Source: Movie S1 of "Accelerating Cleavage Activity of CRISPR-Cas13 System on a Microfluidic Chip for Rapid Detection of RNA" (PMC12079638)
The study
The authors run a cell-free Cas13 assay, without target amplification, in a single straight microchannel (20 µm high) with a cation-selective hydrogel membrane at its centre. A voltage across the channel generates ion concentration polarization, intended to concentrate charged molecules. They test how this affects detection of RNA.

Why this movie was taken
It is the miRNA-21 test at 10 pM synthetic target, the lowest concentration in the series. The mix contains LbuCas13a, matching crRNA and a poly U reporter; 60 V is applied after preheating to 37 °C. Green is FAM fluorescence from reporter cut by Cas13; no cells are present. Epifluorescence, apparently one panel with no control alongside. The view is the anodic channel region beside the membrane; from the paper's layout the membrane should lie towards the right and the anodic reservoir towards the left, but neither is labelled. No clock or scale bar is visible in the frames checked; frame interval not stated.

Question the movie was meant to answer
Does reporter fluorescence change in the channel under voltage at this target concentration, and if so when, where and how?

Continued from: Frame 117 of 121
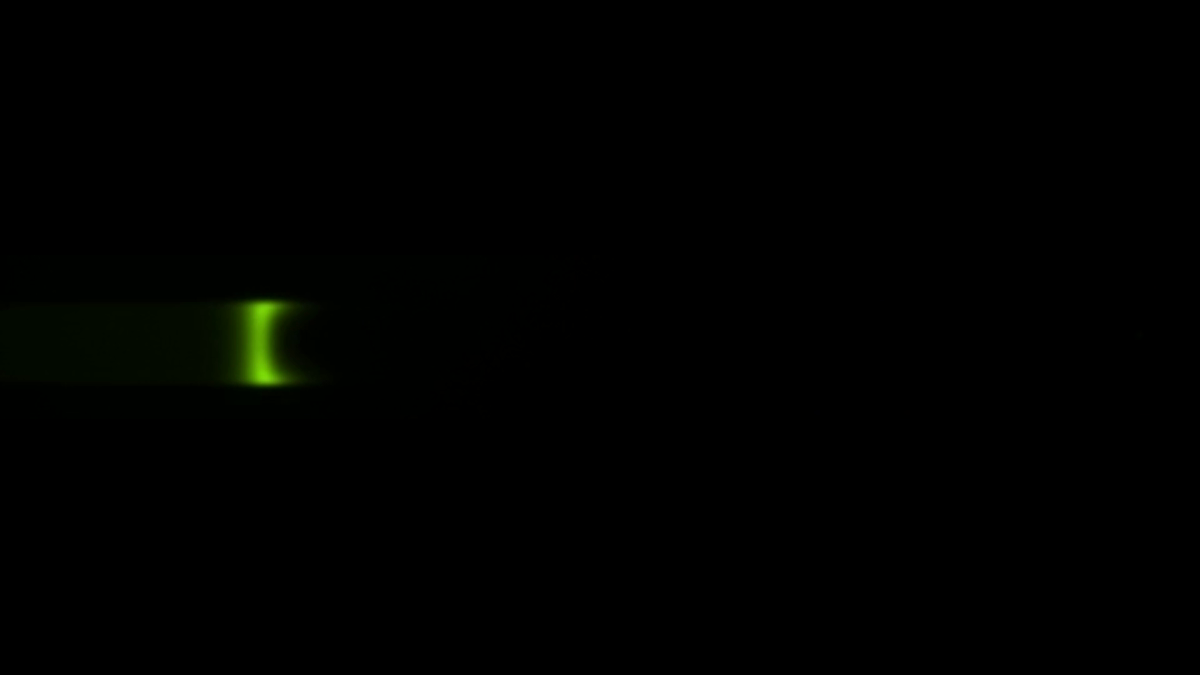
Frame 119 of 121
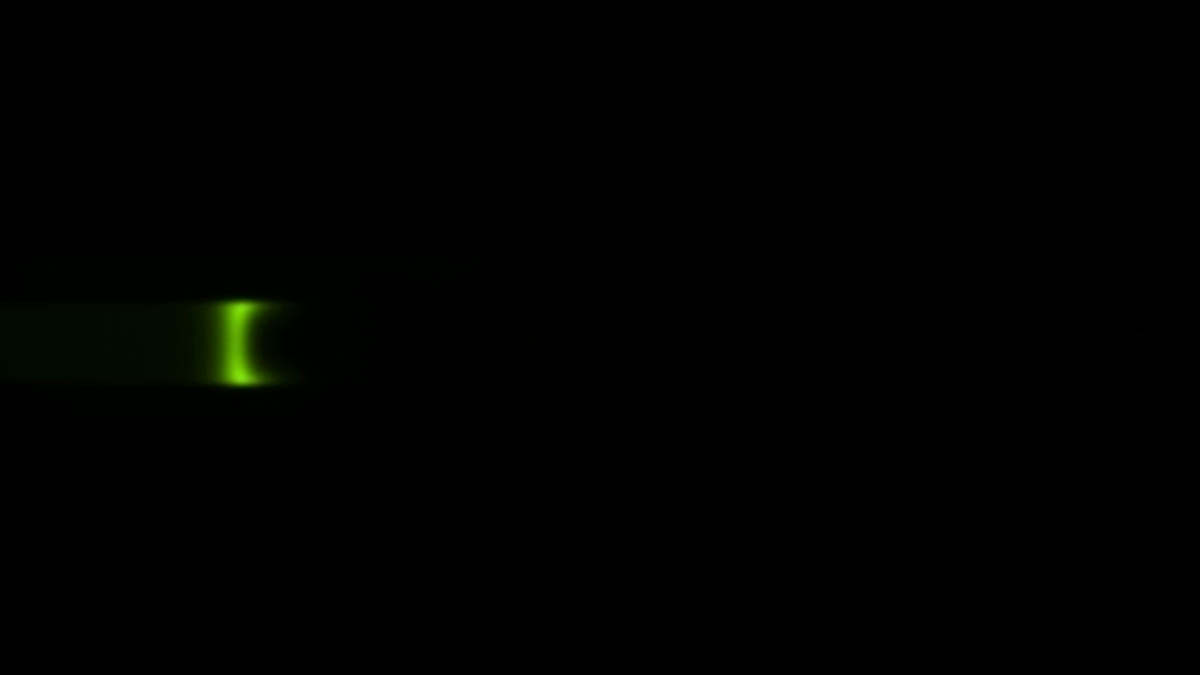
The depletion front goes on carrying the stacked anions in one narrow plug, with no visible sign of a change in field or flow. The FAM plug shifts another three-tenths of a channel width toward the anodic reservoir in two roughly equal steps, at its recent average pace, while the speck behind stays still. It is therefore not settling at a balance point. Two full steps in a row neither confirm nor rule out the irregular frame timing I suspected.

The plug keeps its bow, bright wall-side ends and reservoir-side shoulder, and the channel behind stays dark, so retention and probably recirculation continue. Its FAM gains only two or three percent and the haze ahead hardly changes, giving no sign of a late burst of Cas13 cleavage. The strongest hint of cutting remains the earlier steep brightening, which without a no-target control cannot be separated from delivery of already fluorescent molecules.

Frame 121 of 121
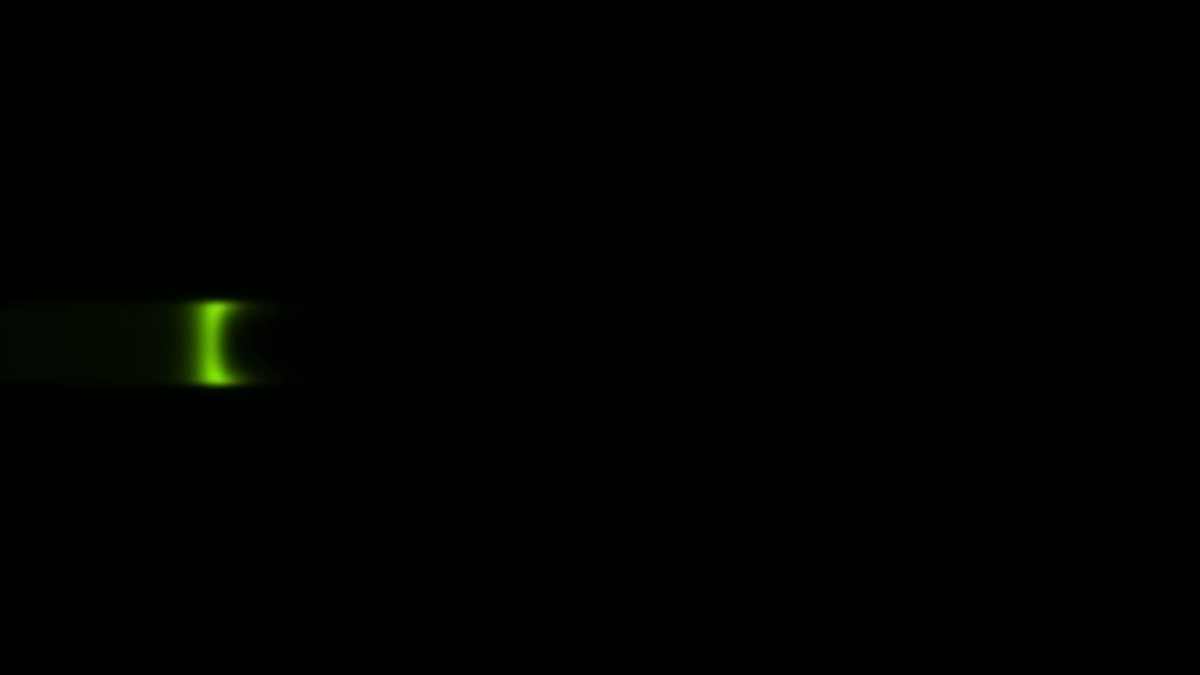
The depletion front still carries the stacked anions in one narrow plug as the movie ends, without reaching a balance point. The FAM plug shifts about another three-tenths of a channel width toward the anodic reservoir in two nearly equal steps, and the still speck behind it shows that the movement is real. That makes four full steps in a row, so the short steps I described as recurring every three or four frames are not regular, and their cause stays open.

The plug keeps its bow, bright wall-side ends and dark membrane side, so retention and probably recirculation persist to the end. Its FAM and the haze ahead are essentially steady.

At 10 pM target, then, FAM signal does become concentrated under voltage. It jumps more than fourfold between frames 33 and 47, then roughly doubles more slowly to the end, with an apparent dip that uneven illumination probably explains. Cas13 cleavage within the plug could have contributed, but this movie alone cannot separate it from stacking of already fluorescent molecules; matched no-target and no-voltage runs would be needed.

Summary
When miRNA-21 pairs with its crRNA, LbuCas13a becomes a general RNase that cuts poly U reporter and frees FAM. At 10 pM few enzymes activate, so the device uses voltage to concentrate the charged reactants. The membrane passes cations and largely excludes anions. An ion-depleted zone grows toward the anodic reservoir, and anions probably stack at its front, where electroosmotic delivery meets electromigration [PMC4721744].

FAM forms a faint, narrow plug near the presumed membrane within the first few frames and already moves reservoirward. It keeps a nearly constant speed to about frame 47, leaving a dark channel behind. Its brightness is almost flat just before frame 32, then rises abruptly, more than fourfold between frames 33 and 47. The front slows to a creep around frames 60 to 75, speeds up again, and from frame 89 to the end advances at about two-thirds of its early speed. A speck fixed in the channel shows that the plug's apparent retreat between frames 62 and 89 is stage movement and that the later advance is real.

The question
The movie answers this partly. At 10 pM, FAM fluorescence does change under voltage: it is concentrated in one narrow, moving plug, faint to frame 31, rising sharply from frame 32 to 33 and brightest at the end. Only a dim zone spreads ahead of the plug and the membrane side stays almost dark, so the change is local rather than channel-wide. The dip around frames 70 to 90 is probably uneven illumination. With the plug at the same place in the view, frame 82 is about 4.6 times frame 33, and frame 121 about 1.5 times frame 67.

Whether this is target-dependent cleavage is unresolved. The steep rise gave roughly ten times more FAM per distance travelled than before, without any gain in speed, and brightening continued while the front slowed. Both favour cleavage over uniform sweeping without proving it; faster delivery, a richer pocket of solution, incompletely quenched reporter or camera nonlinearity remain possible. The paper's other two movies are SARS-CoV-2 target runs, so they are not controls. Matched no-target, no-Cas13 and no-voltage runs are needed, and without a clock onset is known only by frame.

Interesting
First, the plug's curvature follows its real speed through the channel: wall ends trail toward the membrane while it advances (frames 33, 111, 121), but one wall leans reservoirward while it creeps (frame 73). Recirculation could therefore change how reactants mix. I am confident of the shapes, unsure of the cause. Neutral tracer beads and current recording would test it.

Second, brightening switches on within a few frames and then levels off. Reporter could be running out locally, or Cas13 could work less well in the altered salt beside the ion-poor zone. Both are guesses. A similarly abrupt early rise appears in one of the SARS-CoV-2 runs (frames 24 to 31), whereas the other is more gradual. Varying reporter and salt, and running pre-cut reporter alone, would separate these from delivery.

Third, the dim zone ahead has an abrupt edge that moves past the fixed speck and steadily outruns the plug, from under one channel width ahead at frame 41 to nearly four by frame 111. It is a travelling front, possibly of faster anions such as cleaved fragments; what it carries is a guess. Differently labelled intact reporter, fragments and Cas13 would show whether they separate.

